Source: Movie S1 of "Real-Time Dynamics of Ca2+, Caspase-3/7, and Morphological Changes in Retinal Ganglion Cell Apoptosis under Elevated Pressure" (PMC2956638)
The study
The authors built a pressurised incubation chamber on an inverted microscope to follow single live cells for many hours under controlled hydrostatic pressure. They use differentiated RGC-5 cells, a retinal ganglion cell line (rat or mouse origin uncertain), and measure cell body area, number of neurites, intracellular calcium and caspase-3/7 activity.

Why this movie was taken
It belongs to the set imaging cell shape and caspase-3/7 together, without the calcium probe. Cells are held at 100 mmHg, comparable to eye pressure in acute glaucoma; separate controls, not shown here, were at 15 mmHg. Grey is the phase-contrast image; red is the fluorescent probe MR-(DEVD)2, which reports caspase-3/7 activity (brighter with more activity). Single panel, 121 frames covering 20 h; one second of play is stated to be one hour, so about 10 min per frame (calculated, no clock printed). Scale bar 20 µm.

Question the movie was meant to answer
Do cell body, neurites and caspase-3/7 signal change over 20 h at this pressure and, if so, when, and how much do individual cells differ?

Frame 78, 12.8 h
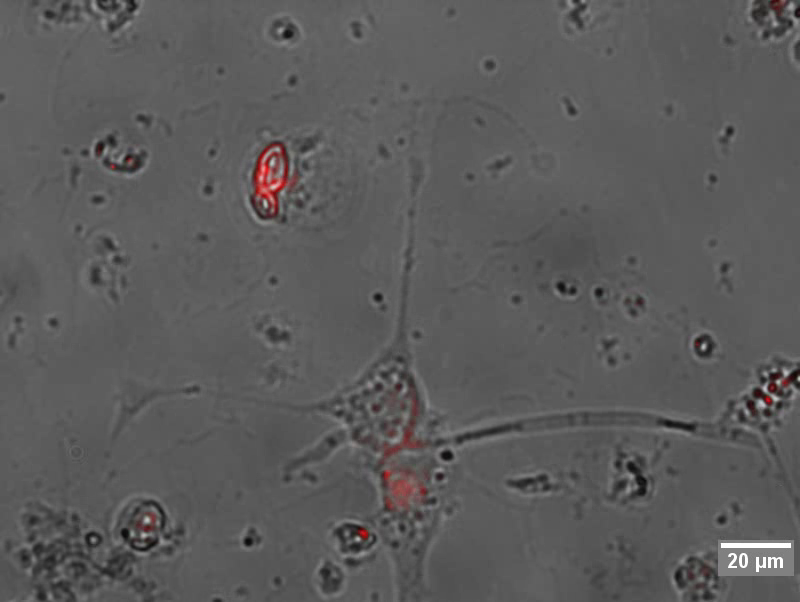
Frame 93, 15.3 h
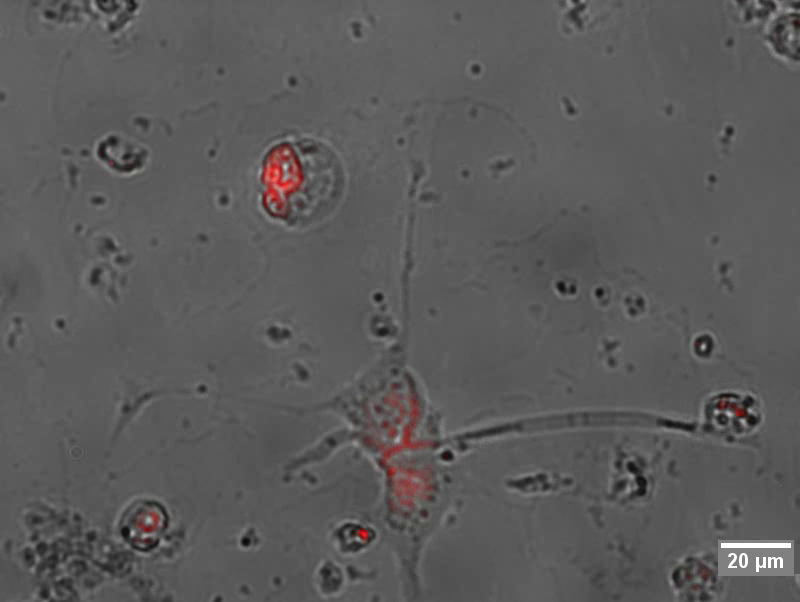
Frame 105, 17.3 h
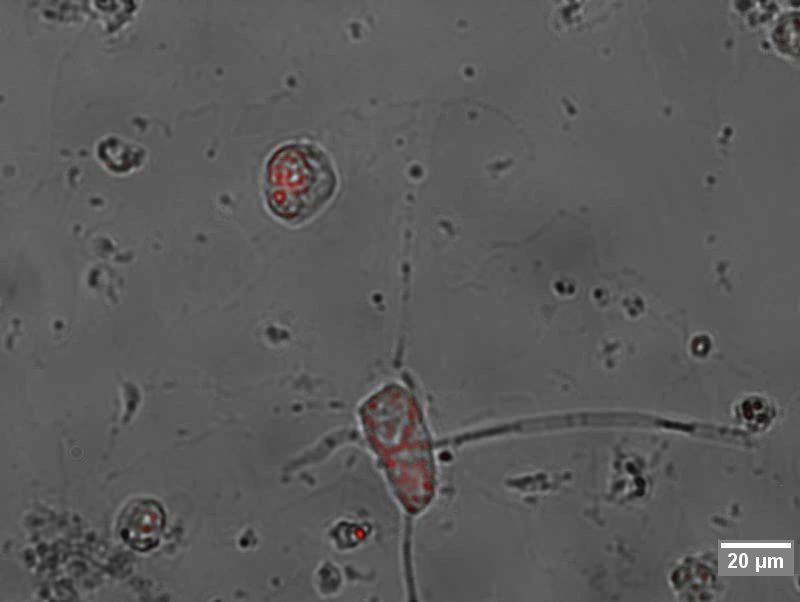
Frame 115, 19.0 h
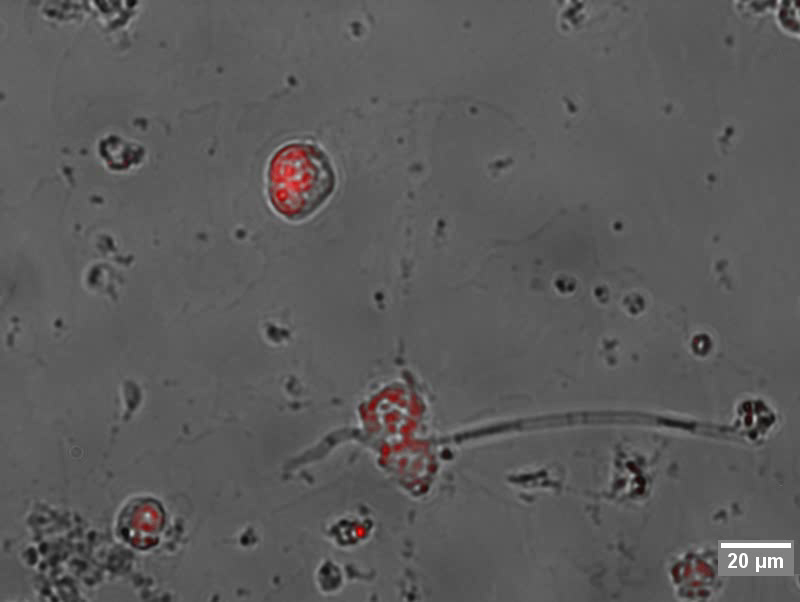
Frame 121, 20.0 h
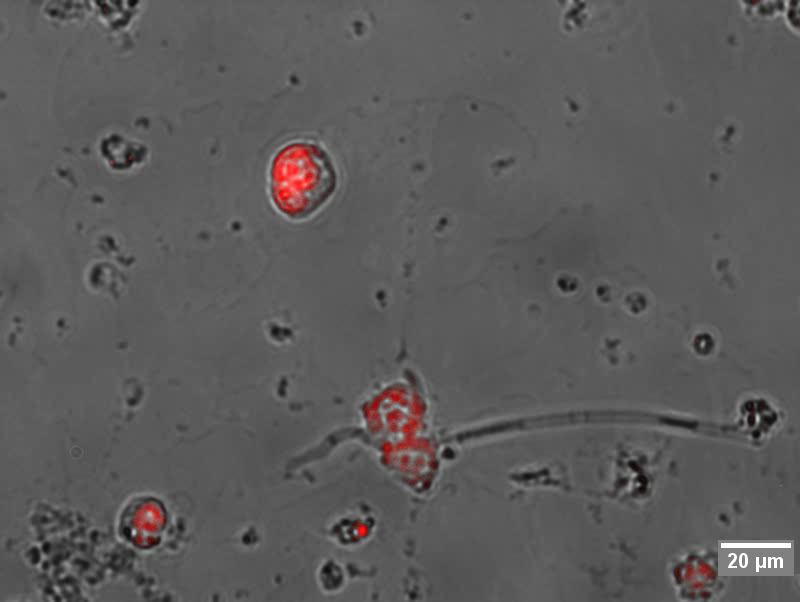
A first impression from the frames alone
The ghost envelope of the dead upper cell tightens and sharpens while its condensed lobes widen. At 12.0 h the remnant is a narrow, sharp, two-lobed body beside a very faint dome. Over the next hours the dome shrinks and gains a definite edge, and the lobes become rounder and wider, until by 16.5-20 h they occupy much of one smooth oval envelope. A membrane that simply burst would be expected to fade or fragment. The opposite changes in the two compartments suggest slow water or solute exchange within a persisting envelope, or late relaxation of the condensed lobes. Deflation under cortical residue is another possibility. Focus may contribute to the edge, but less easily to the change in lobe shape.

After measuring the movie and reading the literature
Burst-looking dead cell envelope slowly shrinks and sharpens
In two dying cells the ballooned, almost transparent envelope did not fade away but shrank over hours and regained a clear edge, while the condensed remains became rounder later; a third, smaller balloon in the same field simply vanished.

What cannot be decided comes first: there is no membrane or permeability dye, no z-stack, and no control movie, so lysis, membrane continuity and cause remain inferences.

Under 100 mmHg the upper cell rounds up and, around 11.7-12 h, changes within two frames into a compact, refractile two-lobed remnant beside a wide, nearly transparent dome. This resembles ballooning and lysis of a caspase-positive cell, that is, secondary necrosis.

The first reader's observation is right. The dome stands still for nearly two hours, then contracts on every measured side: 33.0 µm across at frame 82, 28.1 at 91, 26.2 at 100, 24.4 at 121. Edge contrast rises from 5-12 to over 40 grey levels by frame 99, against 2 for blank background. The lobes first narrow, then widen; upper-lobe area goes from 128 to 86 and back to 130 µm². They thus regain, rather than exceed, their early size. Focus on independent debris is steady from frame 76 to 111, but steps at frames 112-115, so later sharpening is not counted. Red intensity jumps together in unrelated cells and is unusable.

Of three balloons in the field, two behaved this way. The lower-left cell lost contrast at frames 22-24 and its envelope shrank, chiefly on one side and mainly over frames 24-45, without a plateau. Its body kept a width of 8.1 µm through frame 50 and only then widened, to 9.8 µm by frame 110. That lag speaks against a tight coupling of the two compartments and against simple release of the lobes by a slackening wall. The third balloon, on a fragment, vanished within two frames. The middle cell and a right-edge fragment showed no such envelope.

I favour slow deflation of a leaky but continuous envelope, with late rounding or rehydration of the condensed body as a separate step. The two cells shrink at different times, so a single change in medium is unlikely. Osmotic loss and elastic recoil cannot be separated.

The paper prints this cell, including the clear compartment at 16 h, in Fig. 2A, but plots nearly flat area after 12 h and, in the text read, does not mention the envelope. Figs 3, 6 and 7 add nothing on it. Ballooning in caspase-driven secondary necrosis is known (PMC5216131). What remains is hour-scale deflation in two cells of one field: a modest new case.

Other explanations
(1) Mechanical relaxation of lobes squeezed or stretched by the distended wall: about 30% for the lobe change. For: upper-cell widths fall then rise. Against: the lower-left body stayed 8.1 µm wide during most envelope shrinkage. (2) Late rehydration/decondensation of the condensed body, independent of the envelope: about 40% for the lobe change. For: the lag in both cells. Against: no density or thickness measure. (3) Elastic recoil of a residual cortical or protein shell rather than osmotic deflation: about 30% as the driver; not separable here. (4) Change in the medium as sole cause: about 7%; the two cells shrank mainly at about 4-7.5 h and 13.7-16 h. (5) Focus or drift: about 5% for f82-111; contributes after f112. (6) Rotation: about 10%; cannot shrink a near-spherical envelope on all sides in the upper cell, but may contribute to apparent lobe shape. (7) Display scaling: explains the red only.

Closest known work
Nearest opened: PMC5216131 (keyword passages): caspase-3 cleaves DFNA5/GSDME and apoptotic cells blebbing then balloon in secondary necrosis, with time-lapse. Same: caspase-associated death ending in ballooning. What is left: persistence of the pale envelope, its later shrinkage, and late rounding of the remains, in 2 of 3 balloons. PMC9754625 (passages): balloons persist when NINJ1 rupture is blocked; no deflation in the passages read. PMC8720079 (passages): GSDME pores and dextran leakage; no envelope-size kinetics in those passages. PMC10657445 (opened; no match for balloon/bubble/shrink). PMC6288192, PMC5752838, PMC4632591: abstracts only. Their movies and supplements were not viewed.

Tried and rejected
First circle search gave no output and the next locked onto lobe edges; unconstrained rays locked onto inner ridges; replaced by bounded rays. Threshold lobe areas merged with debris; replaced by closed contours, usable but with the stated faults. Global focus rejected for f76-111, accepted for f112-115. Red re-brightening rejected as a shared gain step. Lower-right bubble and right-edge fragment tested as further cases and did not repeat it. Tight simultaneity of lobe and envelope changes tested and weakened.

